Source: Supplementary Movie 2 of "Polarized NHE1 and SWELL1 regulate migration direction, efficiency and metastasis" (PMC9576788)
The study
The authors film human breast cancer cells moving through narrow, collagen I-coated PDMS microchannels and test how ion transporters, ion channels and water channels (aquaporins) that control cell volume contribute to confined migration.

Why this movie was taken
It is part of the basic description of where these membrane proteins are in a moving cell. A single MDA-MB-231 cell expresses the water channel aquaporin 4 fused to mCherry (AQP4-mCherry, red, label "AQP4"), introduced by transient transfection. Live confocal microscopy, one panel, red channel only; the channel walls are not visible. The channel runs horizontally. The paper's standard confining channels are 3 µm wide, 10 µm high and 200 µm long; the exact size used for this movie is not stated. No drug or light stimulation is mentioned. The printed clock (h:min) runs from 00:00 to 02:00 over 13 frames, so about 10 min per frame. Scale bar 10 µm.

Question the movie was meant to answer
How is AQP4-mCherry distributed in a cell migrating in confinement, and does that distribution change over time?

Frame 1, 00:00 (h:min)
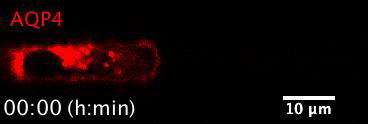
A breast cancer cell sits in its microchannel probably like a plug: the walls are not visible, but its sides run straight and parallel, as if pressed against them. Water crossing its two end faces could then help move it. In the osmotic engine model, from other work, ion transporters and channels set up osmotic differences that draw water in at the front and out at the rear, alongside actin-driven movement (PMC9561764). AQP4 does not pump: its tetramers, with a water pore in each subunit (PMC6262540), only let water follow these gradients faster. Where AQP4 sits could therefore decide which end of the cell is more water-permeable, and the movie asks whether that pattern is polarised and stable.

At this moment the cell is elongated, roughly 30 µm long and 8 µm across, so this channel is probably wider than the study's 3 µm standard. A blunt end faces the empty channel and is probably the front, but one frame cannot show direction. AQP4-mCherry outlines this end and the sides as a thin, weak rim, consistent with plasma membrane. Much more lies inside: a large mass and separate puncta between the nucleus, seen as the dark oval that excludes the protein, and the presumed front, probably secretory or endolysosomal compartments enlarged by overexpression. A bright band also lies behind the nucleus; it could be rear membrane, packed vesicles or both. Brightness here reports protein abundance, not water flow.

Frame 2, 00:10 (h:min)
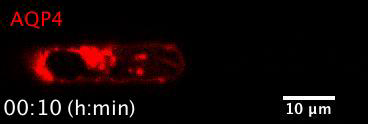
The cell is migrating, and its whole body moves together: in 10 min the blunt end, the nucleus, the AQP4-rich mass ahead of it and the rear band each advance about 4.5 µm. This confirms that the blunt end is the front and that the nucleus rides near the rear, at roughly 28 µm/h. Rear retraction therefore keeps pace with protrusion, with no lengthening; water flux, actomyosin or both could drive this, and AQP4 position alone cannot separate them.

The AQP4 pattern largely travels with the cell. The leading membrane keeps only a thin, weak rim, with faint lines just behind it that may be membrane folds. The rear band stays bright but now curves around the back of the nucleus, probably because membrane and vesicles are packed between it and a rounding rear margin. The puncta ahead of the mass rearrange, consistent with mobile vesicles, though some may simply have changed focus.

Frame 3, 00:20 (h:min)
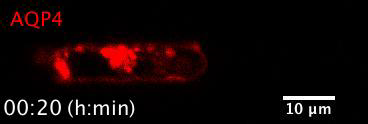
The cell keeps migrating at a steady pace, about 25 µm/h. Its front and AQP4-rich mass advance 4–5 µm in 10 min and the rear band nearly 4 µm, so the rear keeps up with the front and cell length barely changes. The coupling between protrusion and retraction therefore persists, though its driving force remains unresolved.

The rear is where AQP4 is rearranging most. The band that curved around the back of the nucleus is now a shorter, oblique bar, strongest toward one side, with weaker signal beside it. Retraction is probably repacking membrane and vesicles there, although a shift in focal plane could contribute. A faint haze behind the bar may be a thin trailing tail lying partly out of focus.

Ahead of the nucleus, the mass stays compact while smaller puncta change position, including one now beside the nucleus, consistent with vesicle movement. Most of the leading membrane is only thinly labelled, but one front corner carries an AQP4 patch two to three times brighter than the rim, perhaps folded membrane or a vesicle at the surface. It is only about half as bright as the rear bar, so AQP4 stays biased to the rear.

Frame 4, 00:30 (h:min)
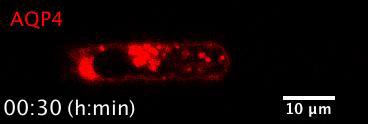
The cell advances another 4–5 µm, still at about 25–30 µm/h, with the rear and nucleus moving at least as far as the front. Retraction therefore remains coupled to protrusion.

At the rear, AQP4 again forms a broad crescent against the back of the nucleus, so the oblique bar at 00:20 was probably a passing change of shape or focus rather than the start of lasting redistribution. The crescent's inner edge follows the nuclear contour, suggesting that membranes and vesicles are packed between the nucleus and the rear membrane. The faint tail behind it is shorter, consistent with its being drawn in, perhaps by actomyosin contraction.

Several discrete AQP4 puncta now lie in the front cytoplasm, one within about 1–2 µm of the leading membrane. They may be vesicles carried forward, though others could have come into focus. The front rim stays thin and weak, so there is no sign yet that they add appreciable AQP4 to it.

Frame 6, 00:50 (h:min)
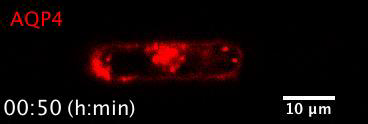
The whole cell slows sharply but does not stall: its front and its rear band each advance only about 2.5 µm in 20 min, roughly 7 µm/h against the earlier 25–30. Both ends slow together, and the rear band hardly moves in the last 10 min, so protrusion and retraction stay coupled. Reduced water flux, weaker actomyosin drive or stronger adhesion could each explain this.

The interior keeps moving. The nucleus and AQP4-rich mass advance 3.5–4 µm, farther than either end, so they shift forward within the cell, and the dark region holding the nucleus lengthens slightly. The faint tail has been drawn in or lost from focus, leaving a smoothly rounded rear.

At the rear, AQP4 spread into a long curved band, then shortened into a cap that follows the rear margin, now separated from part of the nucleus by a gap holding a punctum. This suggests that much of the band is rear membrane or vesicles just beneath it. Short AQP4 streaks also brighten along the sides, perhaps from membrane redistribution or focus.

A bright cluster appeared 7–8 µm behind the tip at 00:40 and was gone by 00:50, when two puncta lay within 1–3 µm of the tip. They could be vesicles moving forward, but the frames are too far apart to link them. The leading rim stays weak, so slowing comes without visible AQP4 reversal toward the front.

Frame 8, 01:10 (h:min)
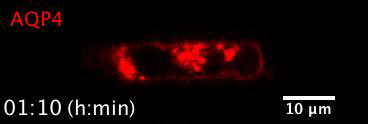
The cell partly recovers its speed: its front advances over 4 µm in 20 min, roughly 13 µm/h, still about half the initial pace. The nucleus, AQP4-rich mass and rear band move as far or slightly farther, about 4.5–5 µm, so retraction still matches or slightly exceeds protrusion.

A faint AQP4-labelled tail reappears behind the band, near where the rear stood at 00:50. The main body has probably pulled away from membrane still held to the channel. The tail's absence at 00:50 may therefore have been partly a focus effect rather than full retraction. The rear band is an oblique bar pressed against the nucleus again, so its shape fluctuates but its rear location persists.

At the front, the tip has flattened and its thin AQP4 rim is more continuous, though still far weaker than the rear. A faint spur reaches about 2 µm ahead of it at one corner, probably a small protrusion along the wall. The puncta near the tip are gone, while a cluster grows brighter about 7 µm behind it, much where the 00:40 cluster sat. This probably reflects vesicles gathering or entering focus; delivery to the rim is not shown.

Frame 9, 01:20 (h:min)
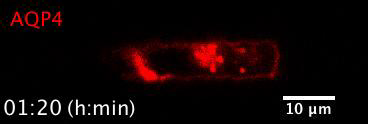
The cell is regaining speed: its front advances nearly 3 µm in 10 min, about 17 µm/h, up from 7 and then 13 but still below the first half hour. The nucleus, AQP4-rich mass and rear band move slightly more than 3 µm, so protrusion and retraction stay matched and cell length holds. The flat front has passed the place where the corner spur stood at 01:10, so the rest of the front has caught up with it.

The faint tail moves forward about as far as the body, so it is probably being dragged along rather than held to the channel, as I suggested at 01:10.

At the rear, the AQP4 band lengthens obliquely across the back of the nucleus and sends a thin extension forward along one side, about where a punctum sat before. Membrane or vesicles are probably squeezed between the nucleus and cell edge.

The front cluster has thinned to a few small puncta, through vesicle dispersal or loss of focus. The leading rim is slightly brighter than before, most at one corner, but still under half the rear signal. Some delivery from the cluster is possible, but so small a change does not show it.

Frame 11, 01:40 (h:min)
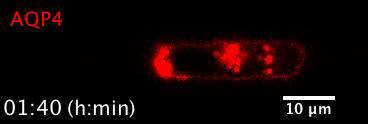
The cell's recovery is uneven: its front slows to about 9 µm/h, then returns to about 20 µm/h, gaining roughly 5 µm in 20 min. The AQP4-rich mass advances about as far and overall length changes little, so retraction stays coupled to protrusion.

During the faster step the rear rounds up. The faint tail disappears, and the oblique AQP4 band becomes a thick cap across the cell's end, behind the nucleus. Membrane and vesicles are probably gathering there as the tail is drawn in, perhaps by actomyosin contraction, although a focus shift could contribute. A rounded rear at 00:50 accompanied slowing, so this shape does not track speed.

AQP4 puncta line up across the cell about 7 µm behind the tip and hold that distance, which suggests they are carried with the cytoplasm rather than delivered to the membrane. The tip changes from flat to rounded but its rim stays weak, so AQP4's rear bias persists despite changing speed.

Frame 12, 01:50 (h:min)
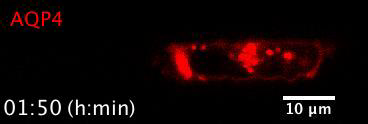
The cell keeps migrating at its recovered pace: its AQP4-rich mass and rear band advance about 3–4 µm in 10 min, near 20 µm/h. Retraction still keeps up with the main front.

The front changes shape. Its rounded rim becomes slanted, and a faint extension reaches about 3 µm farther along one side, probably a thin protrusion at the wall, like the smaller spur at the other corner at 01:10. The corner opposite the extension carries a brighter AQP4 patch, slightly stronger than the one at 00:20. It could be folded membrane or a vesicle near the surface, and it remains much weaker than the rear band.

The rear cap becomes an oblique bar again, with a faint tail back to where the rear stood at 01:40. The tail's disappearance then was probably partly a focus effect, not complete retraction.

The row of front puncta breaks up: one advances with the body while others lag, and two puncta appear beside the nucleus. This weakens my idea of simple carriage with the cytoplasm and suggests independent vesicle movement or focus changes.

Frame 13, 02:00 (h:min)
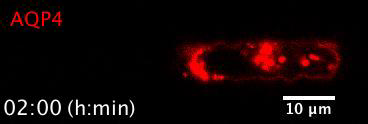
The cell keeps migrating at about 18 µm/h: its AQP4-rich mass and rear band advance about 3 µm. The main front gains about 4 µm, catching up with the thin side extension, so the tip is rounded again. The extension was probably a brief local protrusion that the rest of the front then filled in.

AQP4 at the front changes place rather than simply fading. The 01:50 corner patch is gone, but the shoulder where the extension stood is now brighter, a punctum lies about 2 µm behind the tip, and the curved rim is the brightest of the movie, roughly 1.5 times its usual level. More membrane folded into focus, or vesicles near the surface, could explain this; one frame cannot show whether it lasts.

At the rear, the oblique bar becomes a crescent hugging the nucleus, with a small spot left just behind it, perhaps the remains of the tail. The two puncta on one side of the nucleus disappear, while a short row brightens on the other, through vesicle movement or focus.

Across two hours and roughly 35 µm, AQP4's rear bias survives changes in speed and shape, still at least 2.5-fold at the end. Meanwhile the AQP4-rich mass has shrunk by about a quarter to a third in area, mainly by losing the part that overlapped the nucleus. Some rear signal may be packed vesicles, so greater rear water permeability is plausible but not shown.

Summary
The breast cancer cell probably plugs its channel, so water crossing its two ends could contribute to movement. In the osmotic engine model, from other work, ion transport sets the osmotic differences (PMC9561764); AQP4 only eases the resulting water flow. Over two hours the cell migrates about 35 µm in one direction, its nucleus near the rear. It moves at roughly 25–30 µm/h until 00:30, slows to about 7 µm/h by 00:50, then recovers unevenly to about 18–20 µm/h by 01:40–02:00. Both ends slow and recover together and body length stays within about 1 µm, so retraction keeps pace with protrusion, though water flux and actomyosin cannot be separated here.

AQP4-mCherry occupies a bright rear band, a large internal mass ahead of the nucleus, mobile puncta and a thin outline along the sides and front. The rear band alternates between bar, crescent and cap, and a faint tail comes and goes, partly through focus. The internal mass shrinks and draws away from the nucleus. Puncta rearrange in the front cytoplasm, and the front rim fluctuates, reaching its brightest at 02:00.

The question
The movie answers partly. AQP4 is polarised: at the cell's ends its signal is at least 2.5 times stronger at the rear than at the front rim in every frame, and often four times or more; these are minimum values because the rear is overexposed. The band changes shape but never moves to the front, and the bias survives slowing at 00:50. Patches brighten briefly at the front corners, at 00:20 and 01:50, and the rim is about 1.5 times its usual level at 02:00, too late to know whether that lasts. A large share of AQP4 is also internal, ahead of the nucleus.

It remains unclear whether the rear signal is plasma membrane or packed vesicles. The study's companion movie of SWELL1-GFP, another membrane protein, also shows a brighter rear and bright material ahead of the nucleus, so packed rear membrane could contribute to both. AQP4 at the rear is also not universal: in migrating glioma cells it has been reported at the leading edge (PMC5458289). This is one overexpressing cell, with no general membrane marker, and it is already polarised at the start, so neither the origin of the bias nor its function is shown.

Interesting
1. The AQP4-rich mass loses about a quarter to a third of its area, mainly from the side facing the nucleus. Its rear edge moves about 5 µm toward the front within the cell, mostly between 00:10 and 01:20, while its front edge approaches the tip by 2–3 µm and then returns. The dark region holding the nucleus lengthens from about 9 to 11–12 µm. The nucleus may have lengthened, or compartments beside it may have dispersed or left focus. Fairly sure of the change, unsure of its cause. Test: label the nucleus, Golgi and lysosomes and track them in 3D.

2. The rear band repeatedly reshapes between the nucleus and the cell end, without tracking speed. The nucleus may be squeezing membrane and vesicles there. Fairly sure of the reshaping, unsure of the mechanism. Test: image a membrane dye and myosin in 3D, inhibit myosin, and bleach the band to measure exchange.

3. Puncta repeatedly gather about 7 µm behind the tip, and some come within 1–3 µm of it, yet the front rim stays well below the rear. AQP4 may be delivered little there, or removed quickly; the brighter rim at 01:20 and 02:00 leaves some delivery possible. Low confidence, because puncta change focus. Test: use surface-tagged AQP4 with fast TIRF or volumetric imaging, and block endocytosis.

